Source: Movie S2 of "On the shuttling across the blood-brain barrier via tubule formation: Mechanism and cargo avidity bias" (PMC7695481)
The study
The authors grow mouse brain endothelial cells (bEnd3) as a polarized layer on porous transwell membranes, as a model of the blood-brain barrier. They ask how cargo that binds the receptor LRP1 is handled by these cells, and whether the number of ligands on the cargo matters. The cargo is polymersomes, synthetic polymer vesicles carrying the LRP1-binding peptide angiopep-2.

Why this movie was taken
It is live confocal imaging at faster acquisition than the authors' companion 40 min movie, to follow quick events at some cost in image quality. Polymersomes with on average 22 peptides each (A22-P) were added to the apical side. Red: Cy5-labelled polymersomes. Green: cell membrane, stained with CellMask. Single panel, a 3D rendering in a box with axes in µm (x and y about 37, z 0 to 12). Collected over 5 min; the legend says 50 fps, the text 2 s per optical section. No clock is printed, and the frames do not label which face is apical.

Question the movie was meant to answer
Where is the red signal relative to the cell layer, what shapes does it take, and how do its position and shape change over time?

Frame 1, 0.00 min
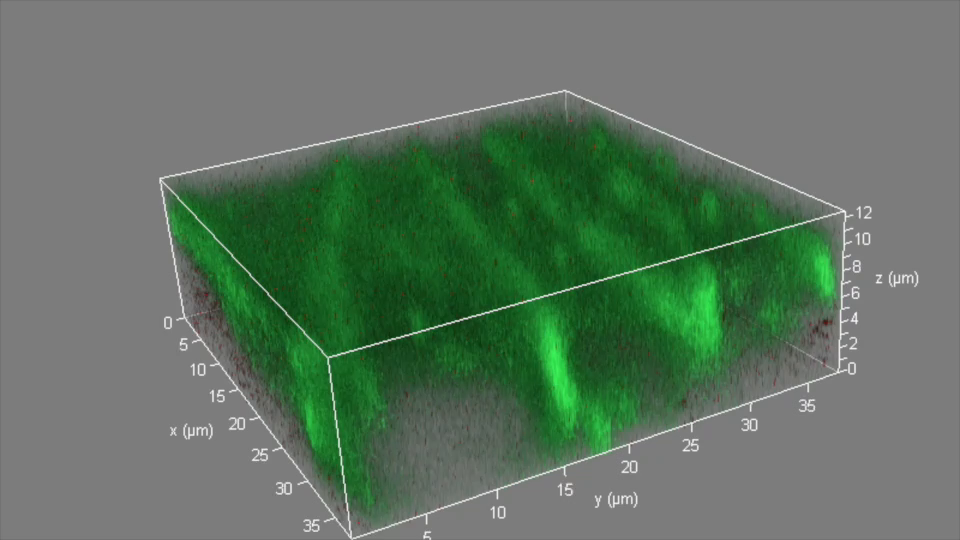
Brain endothelial cells form a thin, polarized sheet, and tight junctions between neighbours normally block leakage between them, so large cargo must pass through the cells. LRP1, an endocytic receptor, can bind angiopep-2 on a polymersome. With about 22 peptides per vesicle, one polymersome could engage several receptors at once, and that avidity may influence whether the cell holds it, degrades it or carries it to the opposite membrane. Other work on these cells describes syndapin-2 vesicular-tubular structures about 0.5 µm wide and up to 2 µm long (PMC8882007).

Here the cells already make a continuous but uneven sheet. CellMask is strongest in long ridges several micrometres deep, probably lateral membranes, though folds could look similar. An unstained dome lies between two ridges. The companion 40 min movie appears to render these same volumes, and its nuclear stain puts a nucleus there, so the dome is a cell body rather than empty space. That movie's clock spaces the volumes 8.3 s apart, so the labels here, about 1 s per volume, may understate elapsed time eightfold.

Cy5 is sparse: fine specks throughout, many perhaps detector noise, and denser grains near the low-z edges. With the apical face unmarked, those grains cannot be called waiting or delivered cargo.

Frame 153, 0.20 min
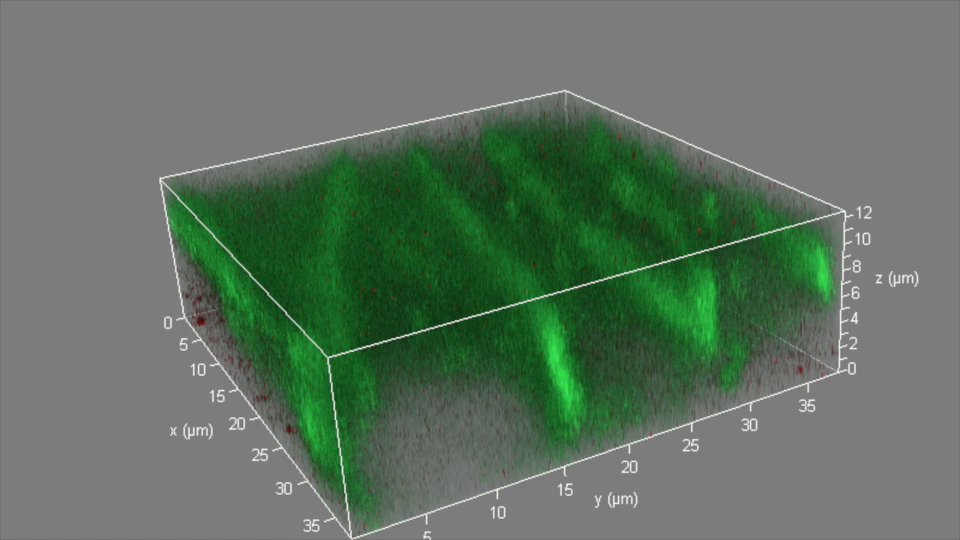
The endothelial sheet keeps its architecture while small parts of its low-z side remodel over a few time points. The main CellMask ridges stay put, which fits stable lateral borders and argues against the whole layer drifting. A patch of membrane beside the foot of one ridge fades over the first few volumes. The neighbouring ridge then grows a short foot, and by now a small, apparently separate membrane patch lies just beyond it. Cells probably extend and withdraw thin, actin-driven protrusions or folds here, though membrane moving in and out of the imaged volume could look similar. If the companion movie's clock is right, each step took about 8 s, an ordinary pace for such protrusions.

The polymersomes show no uptake or crossing yet. A few compact Cy5 grains now stand out near the low-z edges, brighter than the surrounding specks, while the earlier grains at the far edge are gone. None can be followed from one place to another, so they may be clusters diffusing freely or only briefly attached. No Cy5 tubule appears, and the membrane remodelling has no visible link to cargo.

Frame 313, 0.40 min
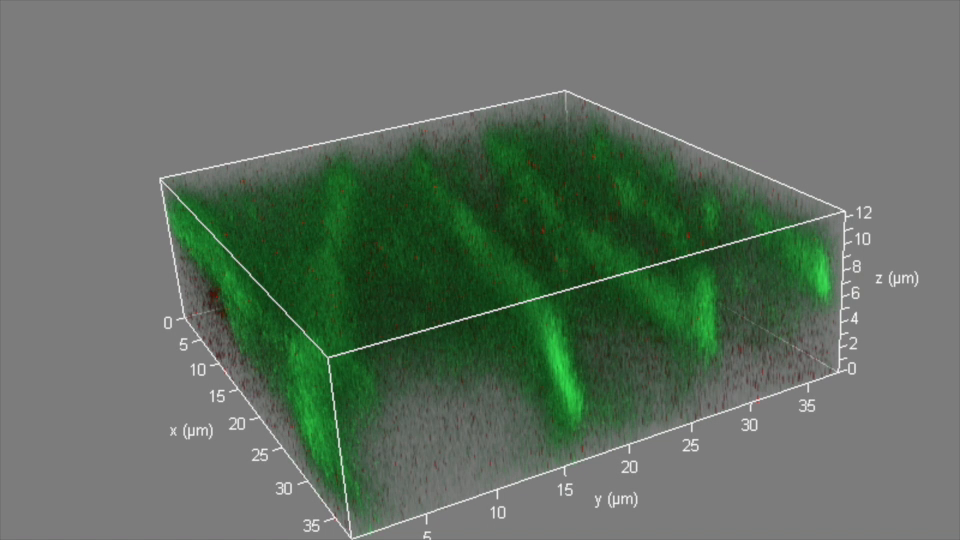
Polymersome clusters keep appearing in the low-z space beside the endothelial cells, but the cells do not visibly capture them. Two compact Cy5 clusters stand out beyond the foot of a membrane ridge at 0.30 min. Two time points later one lies nearer that foot, and a fainter Cy5 patch overlaps the foot of the neighbouring ridge. Both are gone by the next time point, and another cluster now lies at the far low-z edge. They cannot be linked into tracks. Such brief visits suggest loose clusters drifting and perhaps touching membrane, rather than stable, multivalent LRP1 binding, though departure from the imaged volume or sparse sampling could also explain the losses. No Cy5 tubule or crossing is visible.

The detached membrane patch vanished by the next time points, so my earlier protrusion reading is weaker: a drifting stained fragment is equally plausible. The main ridges persist. CellMask between them has lost 20 to 30% since the start, against roughly 15% along the central ridge, probably mostly through bleaching made steeper by the display.

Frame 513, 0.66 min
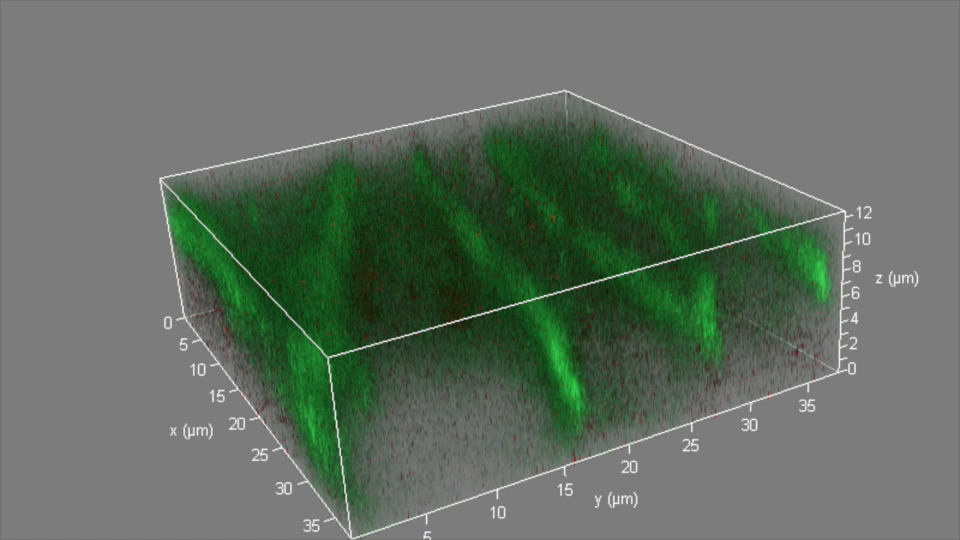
Polymersomes now linger against the endothelial sheet and also form their first bright, elongated assembly. From 0.58 min, two dim, broad Cy5 patches lie between two neighbouring membrane ridges, and patches remain there through the current frame, about five time points later. They shift by a few micrometres between volumes, so they may not be the same clusters. They appear dark through the CellMask signal, which probably places them beneath the sheet or in its lower part, but overlap in this projection cannot show uptake.

Beyond the neighbouring ridge's foot, a loose group of grains at 0.58 min is followed at 0.60 min by an intense, angular Cy5 form several micrometres long at the edge of the volume. It is reduced to one compact grain at the next time point. A tubular carrier could look like this, but an angular form seen once fits an aggregate that moved while successive depths were scanned. The longer stay beneath the sheet could reflect LRP1 binding or simply confinement in the hollow. The ridges hold their positions, and no crossing is resolved.

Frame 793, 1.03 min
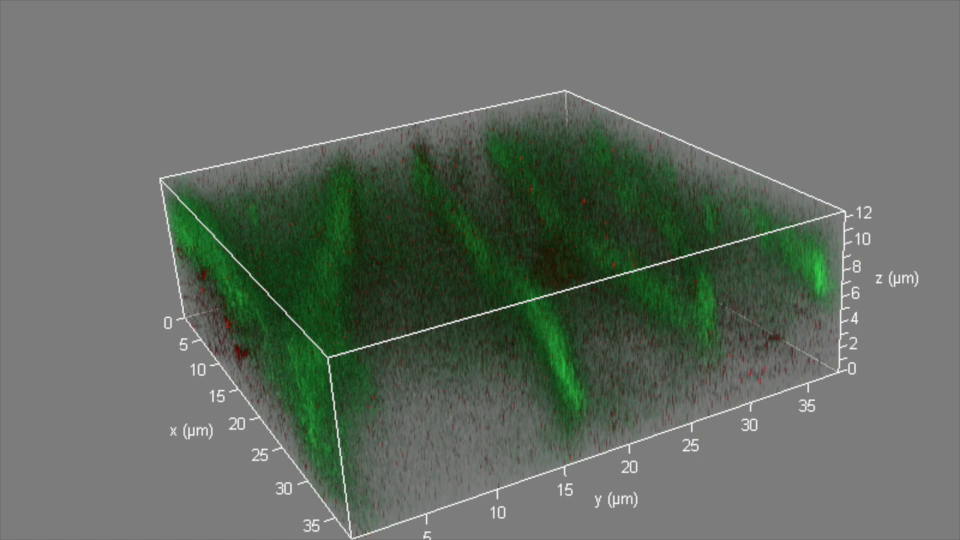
Polymersomes now gather in larger clusters in the low-z space beneath one edge of the endothelial sheet, and one dim patch beneath the sheet can be followed for the first time. From 0.72 min small Cy5 grains lie under the outermost membrane ridge. At 0.85 min larger clusters appear there, one close against the ridge. A compact cluster follows, then one elongated over several micrometres at 0.97 min, and smaller separate grains now. The elongated form lies outside the strong CellMask signal and lasts one time point, so it is more likely a loose aggregate, or one smeared by motion during scanning, than a transcellular tubule.

In the hollow between the central ridge and its neighbour, a dim Cy5 patch is present at nearly every time point from 0.74 to 0.89 min, shifting gradually by several micrometres, and patches return there from 0.94 min until now. If this is one object, cargo can stay near the cells for about ten time points. Weak LRP1 contacts, transport inside a cell or confinement could each slow it. The ridges hold position while CellMask between them dims further, probably through bleaching.

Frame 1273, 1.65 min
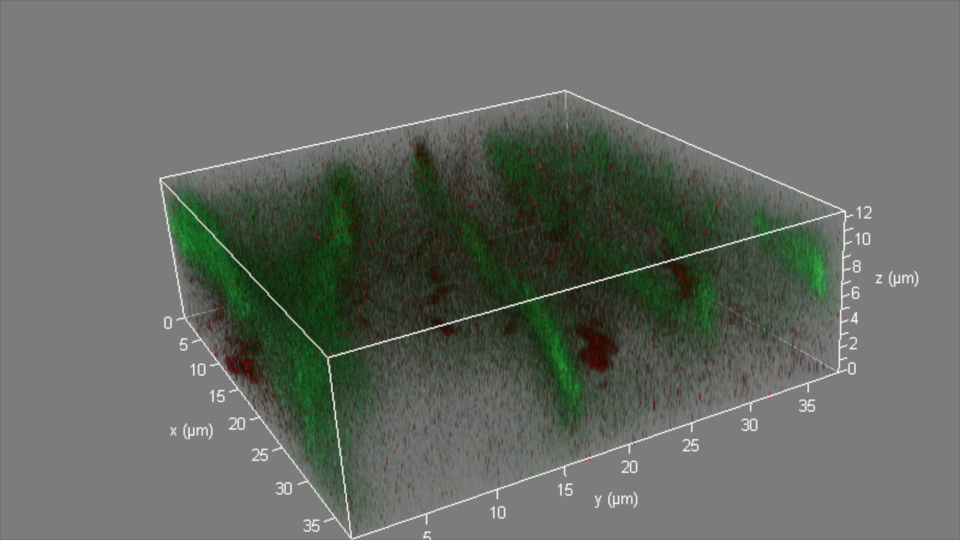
Polymersomes now form the largest assemblies so far, and they return to the same side of the central membrane ridge, beside the nucleated cell. A dim Cy5 patch nears that ridge at 1.34 min and lies against it at 1.44 min. At 1.52 min a dense cluster about 3 by 4 µm sits beside the ridge; it shrinks over the next two time points and is absent at 1.57 min. The similar cluster present from 1.63 min until now is therefore a second arrival or a return. Each is far larger than one vesicle, and wider than the 0.5 µm tubules described in these cells (PMC8882007), so aggregates are likelier than single carriers. Cellular release is possible, but no passage through membrane is resolved.

At the neighbouring ridge's foot, a Cy5 cluster seen at 1.23 min remains and enlarges through 1.27 min. An elongated patch overlaps that foot now, a candidate for membrane contact or a tubular carrier, though projection could create the overlap. Contacts thus last a few time points. More patches show between ridges, partly perhaps because CellMask has dimmed. The ridges hold position.

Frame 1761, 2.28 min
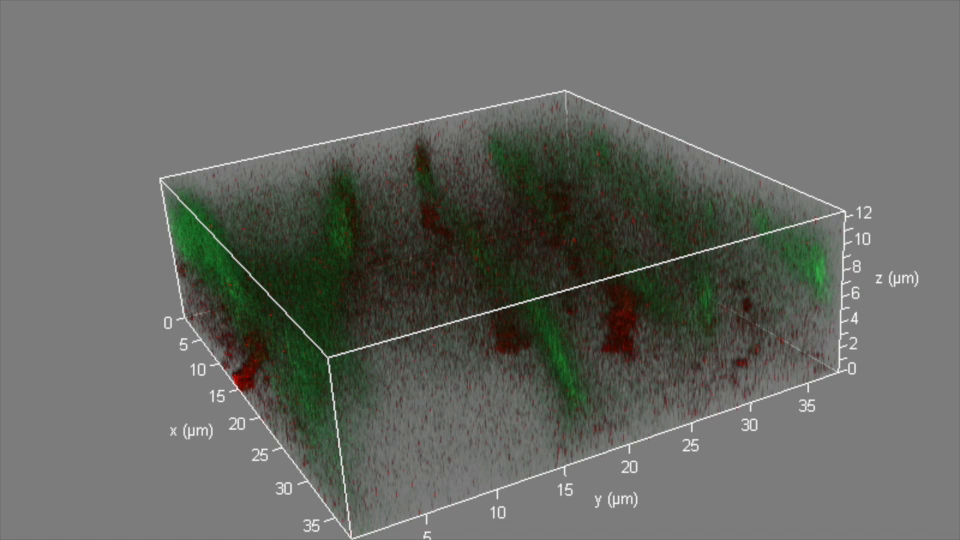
Polymersome assemblies are becoming larger and more widespread on the low-z side of the endothelial sheet, and some now last for several time points. The dense Cy5 cluster beside the central ridge stays from 1.63 to 1.72 min, reaching about 4 µm across, then becomes elongated by 1.75 min and has left only a small remnant by 1.86 min. Scattered grains and other elongated patches follow. From 2.16 min a cluster near the far low-z edge is followed, step by step, by clusters closer to the central hollow, 1 to 5 µm apart. By now a broad column fills that hollow, with further patches across the central ridge, along its upper part and under the outermost ridge.

The column therefore probably drifted in from the side, which does not need release by the cell beside it. Branched forms could be tubular carriers, but no continuous path through membrane is resolved, and aggregates deforming during scanning remain plausible. The elongated patch at the neighbouring foot is gone a few time points later, which weakens the case for stable attachment there. The ridges stay in place, although CellMask along the central one is dimmer.

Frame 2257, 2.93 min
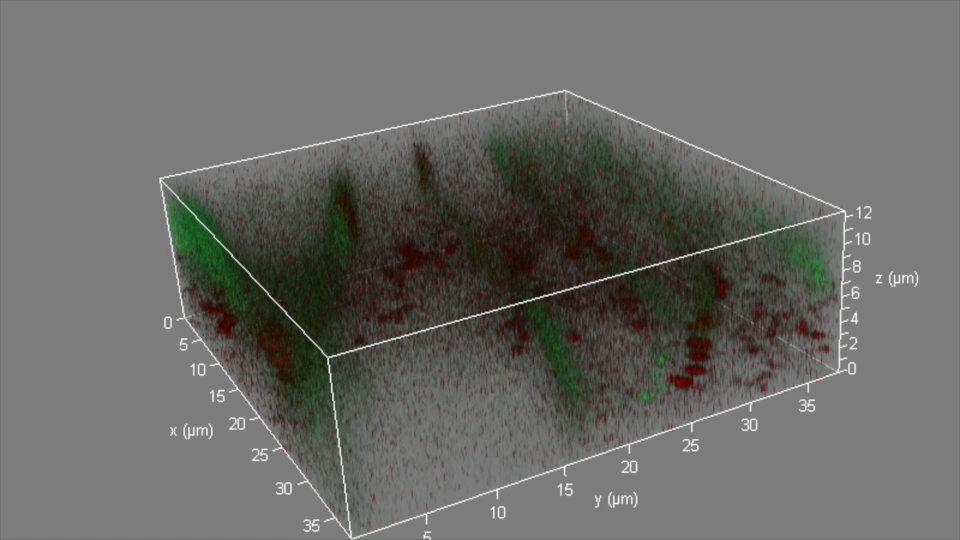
Polymersomes arrive on the low-z side of the endothelial sheet in bursts, on top of a steady overall rise in Cy5. The column in the central hollow moves off rather than simply vanishing: clusters appear progressively farther toward the far end of the layer from 2.30 min, and at 2.35 min a hooked form about 8 µm tall stands there. Few clusters remain at 2.50 min, so my suggestion of a gathering site in the hollow looks weaker. Scattered clusters return at 2.60 min. A dense Cy5 cluster meets the neighbouring ridge's foot at 2.82 min, and by now a beaded chain several micrometres long descends from that foot, with many grains elsewhere. About twice as many clusters are visible per volume as half a minute earlier, partly because fading CellMask hides fewer of them.

The chain is a candidate for cargo leaving the membrane, perhaps through a tubular carrier. However, its separate, stepped segments also fit one aggregate moving while successive depths were scanned. Small CellMask patches run roughly parallel beside it, so stained membrane may be travelling with the cargo, either shed by a cell or attached to an aggregate. The main ridges hold position, and no passage through the sheet is resolved.

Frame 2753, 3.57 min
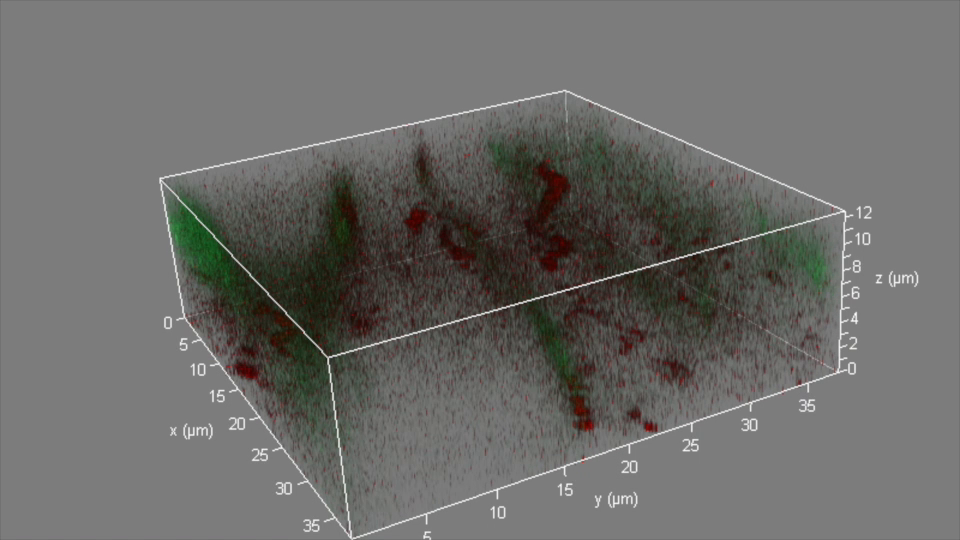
Polymersome assemblies now extend up to the level of the endothelial sheet, not just into the space below it, and two of them hold together over several time points. The beaded chain and its stained fragments are gone by 3.03 min, which weakens my reading of that chain as a carrier leaving the membrane. A curved Cy5 form several micrometres long stands between ridges from 3.36 to 3.40 min, tilting but moving only a few micrometres. Another appears by the central ridge's far part at 3.46 min, shifts slightly deeper into the hollow and stays through seven time points; it is S-shaped now. The perspective places its upper end at least about 5 µm above the volume's floor.

That persistence makes it a better candidate for a cell-associated carrier than the earlier one-volume forms. But its outline changes at every time point and it is longer than the 2 µm tubules described in these cells (PMC8882007), so an aggregate deforming or moving during depth scanning remains at least as likely.

Cy5 beads also line the central ridge's foot now, perhaps as brief membrane contact. The ridges persist, and no entry or exit is resolved.

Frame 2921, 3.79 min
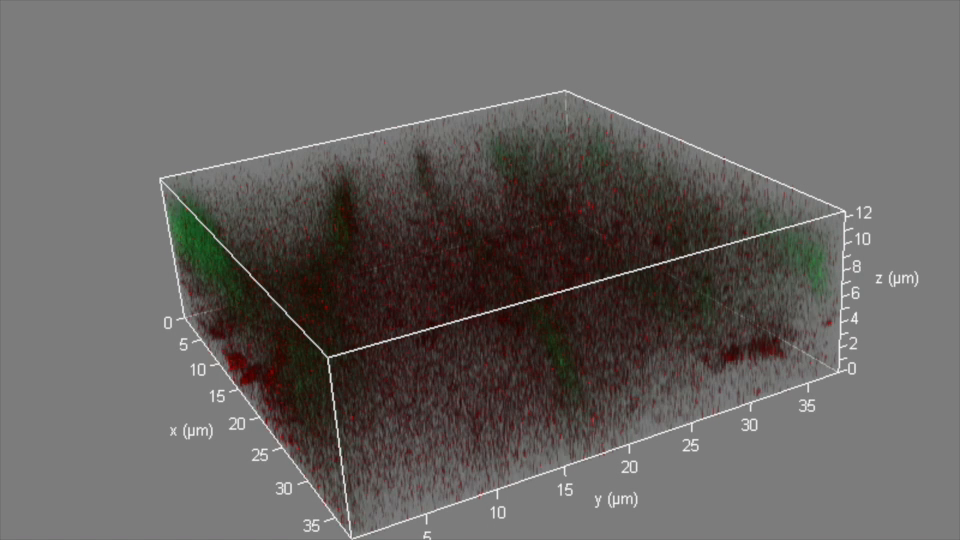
Polymersomes linger beside one endothelial membrane ridge, and then a broad Cy5 haze spreads over the cells. The S-shaped assembly splits into two upright pieces at 3.58 min, shrinks to small clusters by 3.61 min and is gone at 3.63 min, while the beads leave the central ridge's foot. A mobile, divisible aggregate explains this more simply than an anchored carrier. A dense cluster several micrometres across then sits at the base of the ridge next to the outermost one from about 3.61 to 3.74 min, changing shape over some eight time points. Multivalent LRP1 binding could hold it, as could confinement or successive aggregates; internalization is not resolved.

At 3.77 min an intense Cy5 cluster appears at the low-z edge under the outermost ridge, and at the same time fine Cy5 specks begin to fill the volume. By now the haze even overlies the nucleated cell body, which had stayed clear. Dispersed vesicles would hardly flood a cell body so suddenly, so out-of-focus light from a large aggregate passing outside the volume is likelier. Compact clusters persist near the low-z edges, and the main ridges hold position.

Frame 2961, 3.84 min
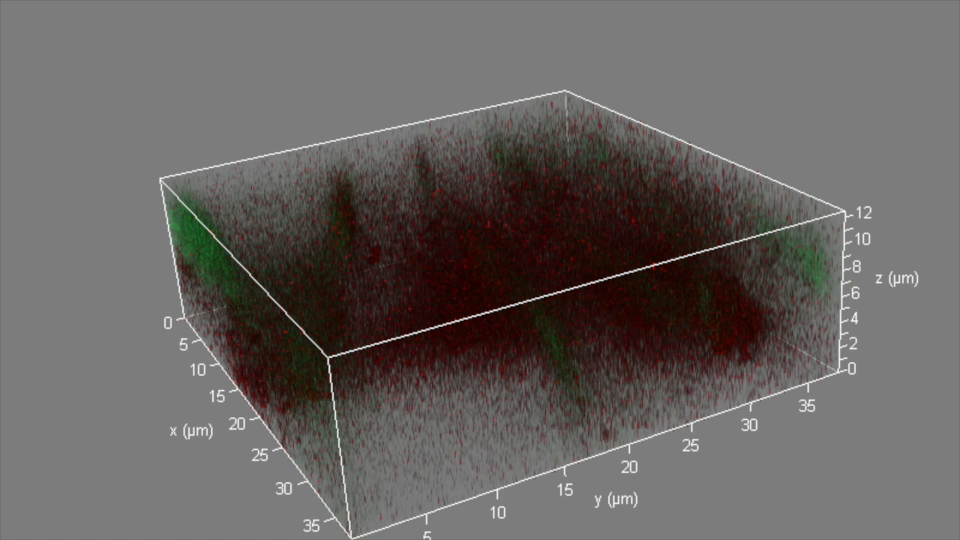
Polymersome signal now forms a broad, diffuse cloud whose boundary passes across the endothelial cells within a few time points. The Cy5 haze peaks at 3.82 min, at roughly three times its earlier level, then leaves the nucleated cell body and condenses into a dense band between the cell bodies across the middle of the volume, while the near low-z space clears. Noise or display scaling would not form such a moving boundary.

The boundary shifts by several micrometres per time point, and it first covered a nucleus, where extracellular vesicles could not have been. Coordinated transcytosis across many cells is therefore unlikely. Out-of-focus light from a large aggregate passing just outside the imaged depths probably explains it best; dispersed polymersomes could still contribute to the part between the cells. Projection cannot separate a retreat across the sheet from a rise toward it.

The compact clusters at the low-z edges give way to broader patches, perhaps as aggregates move or merge with the haze. The main CellMask ridges hold position throughout, so the cargo moves without visible displacement of the layer. No uptake, tubule or passage through membrane is resolved.

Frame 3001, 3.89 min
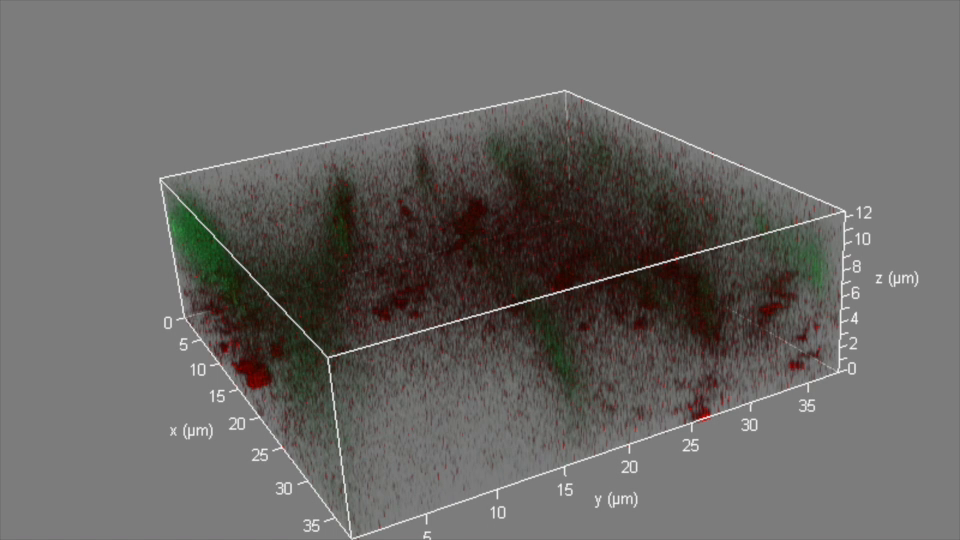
The polymersome haze fades around the endothelial cells over the next three time points, leaving discrete clusters, so the cells were not visibly retaining that diffuse signal. The Cy5 haze thins broadly rather than only shifting aside, which fits a large out-of-focus aggregate moving away, though dispersed vesicles washing out would also dim it.

As the haze fades, an intense cluster appears at the low-z edge beyond the central ridge's foot. It dims as it moves away along that edge, and a small remnant now lies farther on. If this is one object, it covered about 8 µm in two time points. That is several micrometres per second by the labels, but only about 0.5 µm per second if the companion movie's clock applies, so flow in the fluid is not required. A curved patch between ridges shifts a few micrometres and now trails a thin tail. That tail could be a brief tubule, but a deforming aggregate is likelier.

A cluster beneath the outermost ridge instead holds its place for two time points, too briefly to show binding. The CellMask ridges remain fixed, and no uptake or crossing is resolved.

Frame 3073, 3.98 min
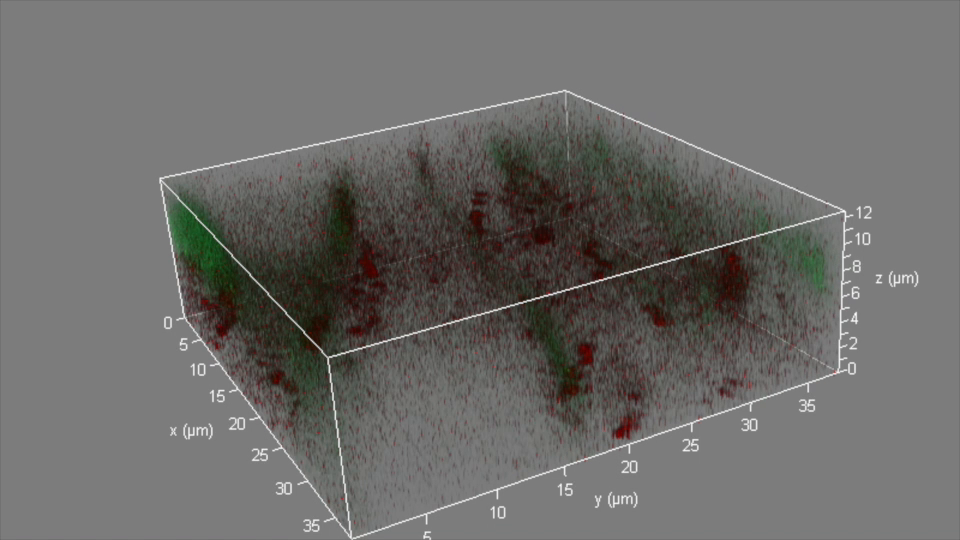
The last of the diffuse polymersome haze clears from between the endothelial cells, and cargo there is now in discrete, mobile assemblies. By 3.94 min two dense Cy5 clusters, each several micrometres across, stand out between ridges. An elongated form occupies much the same region for the next two time points, then only small patches remain. This is another candidate tubule, but its changing outline fits aggregates deforming or replacing one another better than one stable carrier.

Cy5 also reaches the central ridge: beads overlap its foot at 3.97 min, and a larger patch now lies there with a compact cluster beside it. Cells may be binding these through several LRP1 contacts, but overlap at two time points cannot distinguish binding from passing aggregates.

The neighbouring ridge's lower part looks shorter and more diffuse as a Cy5 cluster appears along its side. That foot has been losing CellMask since the start, faster than the other ridges, so the shortening probably reflects this fading and the overlying cargo rather than a membrane response to it. Uptake and crossing remain unresolved.

